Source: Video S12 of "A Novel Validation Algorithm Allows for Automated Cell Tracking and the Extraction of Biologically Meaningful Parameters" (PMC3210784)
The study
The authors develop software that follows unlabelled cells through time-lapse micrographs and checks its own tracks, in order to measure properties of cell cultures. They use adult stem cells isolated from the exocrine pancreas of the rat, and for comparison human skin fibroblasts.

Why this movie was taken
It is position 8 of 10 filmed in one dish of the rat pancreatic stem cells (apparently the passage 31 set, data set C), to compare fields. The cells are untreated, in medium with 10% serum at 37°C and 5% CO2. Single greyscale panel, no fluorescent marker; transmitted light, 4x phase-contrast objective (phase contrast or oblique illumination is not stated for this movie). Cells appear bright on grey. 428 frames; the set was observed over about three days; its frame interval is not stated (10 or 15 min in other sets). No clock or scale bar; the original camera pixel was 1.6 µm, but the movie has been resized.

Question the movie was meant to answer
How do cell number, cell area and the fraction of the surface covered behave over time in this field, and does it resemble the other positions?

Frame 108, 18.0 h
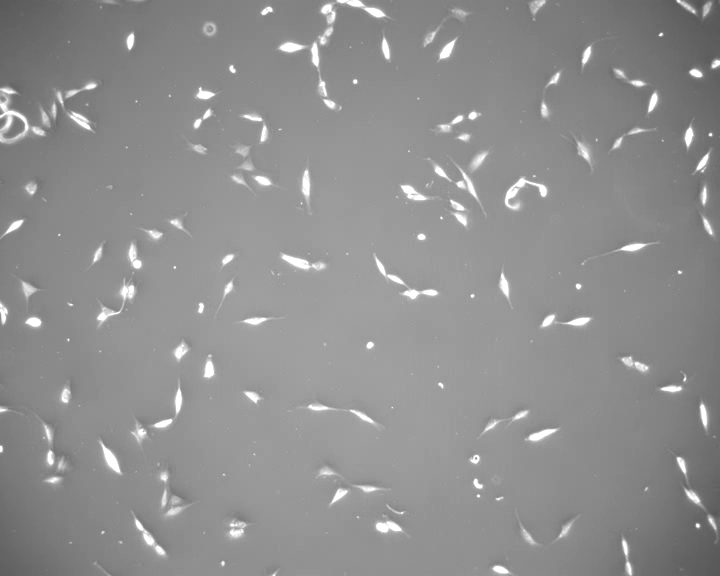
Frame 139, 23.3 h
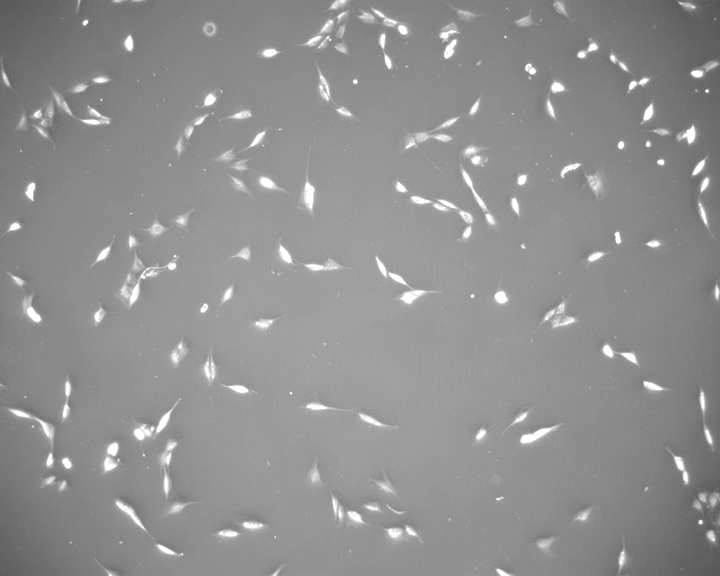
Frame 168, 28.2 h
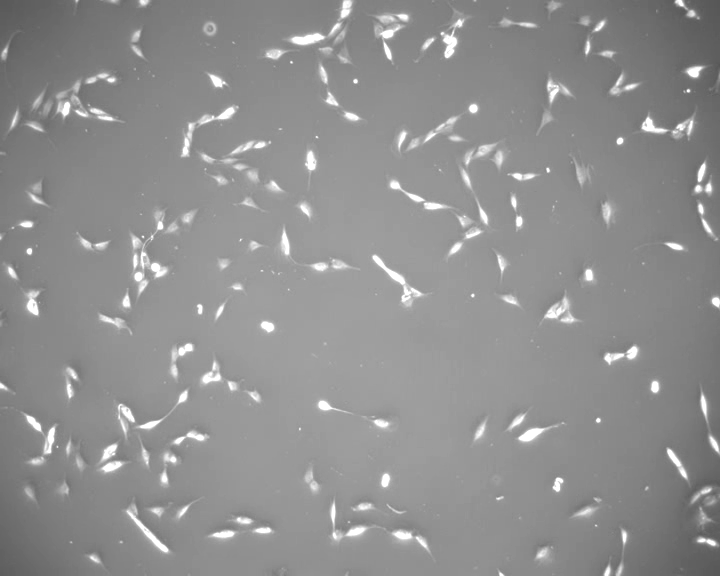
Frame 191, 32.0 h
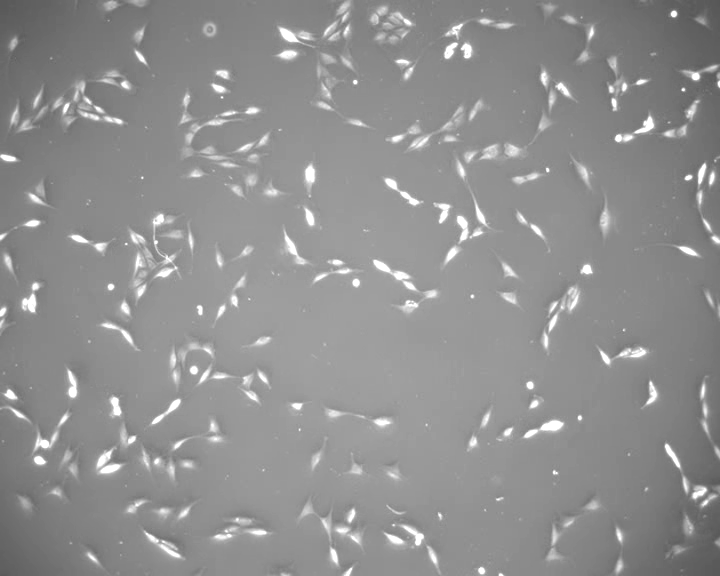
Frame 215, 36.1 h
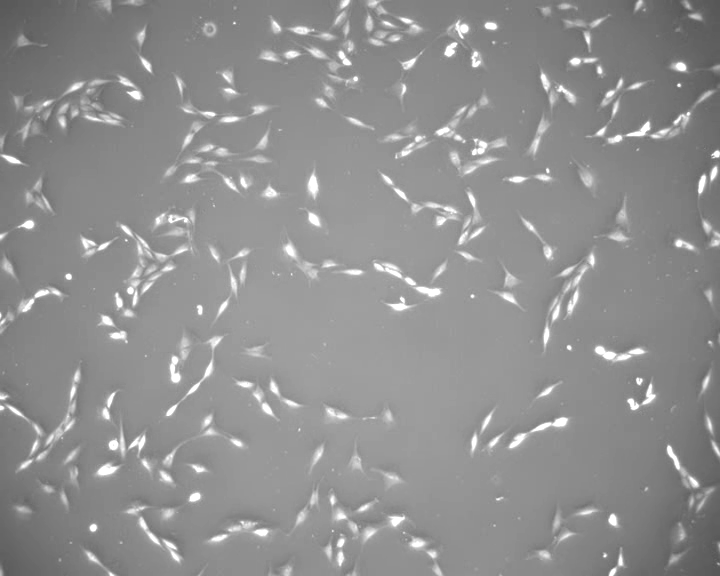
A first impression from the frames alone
A flat-cell lineage keeps its shape for generations, and one branch seems to stop dividing while the other continues. Seen: the broad cell at 18–23 h divides near 24.6 h into two broad, dim daughters. The lower one divides near 34.7 h, and its flat daughters divide near 44–46 h. The upper one divides only near 39 h, and its two flat daughters stay recognisable at nearly the same place, with no evident division, through about 58.8 h. Very large, dim cells with a rounded thick centre are still there from 59.5 to 72 h. Inference: a spread state is inherited in this family, and one branch may have slowed or left the cycle while small cells nearby keep dividing. At passage 31 this could be onset of senescence, polyploidy or differentiation. The notes follow only the fast branch.

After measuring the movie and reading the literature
Related flat cells all stop dividing together
In a dish of fast-growing rat pancreatic stem cells, one broad, flat cell's descendants divided on schedule and then all six of them showed no further division for the last 25 to 34 hours of filming, while small cells beside them kept dividing.

The tests that would settle this could not be made: there is no stain for DNA, EdU, p21 or beta-galactosidase, and I did not score all sister and cousin pairs in all fields. What follows is one family, chosen by eye.

Cells in this dish normally divide about every half day. The reader noticed one broad, dim cell at 18-23 h and suspected that its descendants keep the flat look and that one branch leaves the cycle. I followed the family both ways.

The flat look is young. The broad cell, M, is a daughter of an ordinary bright spindle that divides at frame 58. M divides at 24.1 h, its daughters at 33.4 and 37.1 h, and the lower daughter's two offspring at 44.3 and 45.9 h. These cycles, 9 to 14.5 h, are normal or fast. M's daughters are unusually dim but not unusually large in segmented area.

Then M's family stops: 6 of 6 end cells, 3 of 3 sister pairs. The upper cell's two daughters show no mitosis for 34 h; a brightness measure that catches five of five known mitoses finds none in them, and they end above the 99th percentile of body scale. The four granddaughters on the supposedly continuing side also show none for about 26-27 h, judged by eye.

The wider clone is less uniform. Two cousins probably stop, but at least one other appears to divide at frame 258. That makes 8 of 10, with last divisions spread over about 13 h.

The culture has not stopped. A neighbouring spindle family cycles every 11-13 h, small cells touching the flat ones divide at frames 330 and 410, and a crude count quadruples. The upper pair stopped beside bare plastic, so crowding alone is a poor explanation. In 1 of 3 other movies one sister pair does the same for about 45 h.

The best reading is a family-correlated exit or long pause. Kinship and place are confounded, permanence is unknown, and senescence, differentiation and polyploidy cannot be told apart.

The source paper measures lifetimes only between two mitoses, so such cells drop out; it reports symmetric siblings and names "everliving" cells as an expectation. Flat, larger non-dividers with lineage structure are already described in marrow stromal colonies (PMC13473582, PMC6447157), and sisters stopping jointly in intestinal organoids (PMC9708068). This is a new case of a known kind. Scoring all ten fields with censoring, then staining the end cells, would test it.

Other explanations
1. CONTACT INHIBITION. For: the paper shows cycles lengthening from about 12 to 20 h at confluence (Fig 11b), and L's granddaughters become crowded. Against: U's daughters stop at 37 h beside bare plastic while denser neighbours divide. About 10% as the sole cause.

2. LOCAL ENVIRONMENT rather than lineage. For: relatives stay close together; a persistent debris particle sits by the L granddaughters from about frame 274. Against: unrelated small cells touching them divide; the cousin pair stops about 100 px away; dimness starts in R's daughters. About 25%.

3. MISSED DIVISIONS. Five of five known family mitoses are caught by brightness; none in U1/U2, under 5%. L's granddaughters were judged by eye only and crowd late: about 15%.

4. POLYPLOIDY OR FAILED CYTOKINESIS. For: large round bodies at the end; U2 shows two parallel bright bars at 340-364, folds or two nuclei. Against: every division seen separated two bodies. About 15%; untestable here.

5. CHANCE in a slow tail. Completed cycles above 27 h are rare in set A (Fig 11b), but that plot is of another data set, excludes unfinished cycles, and this clone was chosen after viewing, so no probability can be attached.

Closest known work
Nearest: PMC13473582 (opened in passages), human bone marrow stromal colonies traced through seven generations. Cells that stop dividing (84 h threshold) are flat and larger than spindle-shaped active cells, and their number varies strongly by colony. It quotes Whitfield 2013 (not opened): parents of pairs that both stopped had longer division times. Same: flat non-dividers among spindle-shaped dividers; pairs stopping together. Differs: human marrow, many clones, far longer follow-up. Here the parents cycled in 9-13 h, against the Whitfield trend.

PMC6447157 (opened in passages): BMSC time-lapse; slow progeny have more senescent daughters; senescence not explained by cell contacts. Same: lineage-linked stop not due to crowding. Differs: cell type, many clones.

PMC9708068 (opened in passages): intestinal organoids; sisters jointly cease or continue in 97% of pairs when death is ignored, cousins mostly concordant. Differs: epithelium with a niche.

PMC6299096, PMC4890426 (abstracts only): lineage correlation of fates; censored lifetime data.

LEFT AS NEW: one example in rat pancreatic stem cells, plus the point that the source's lifetime measure leaves such cells out.

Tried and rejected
- "One branch stops, the other continues": rejected. L's branch makes one more division than U's, then all four granddaughters stop.
- "The flat shape is kept for generations": weakened. R is a bright spindle with long processes, U and L are not unusual in area at frame 178, and family cells pass through spindle forms (U at 182-200, U's daughters at 275-310).
- "The whole clone stops together": rejected; a cell of S's family appears to divide at 258, and last divisions spread over about 13 h.
- Area segmentation at frame 258: merged pairs, not used.
- U2 bright peaks at 253 and 389: floating bodies.
- Drift estimate from the small ring at top: six of eight within 0.7 px, two wild; not used.
- Giant bright cell in S11 (frames 232-428, no division): different morphology, not counted.

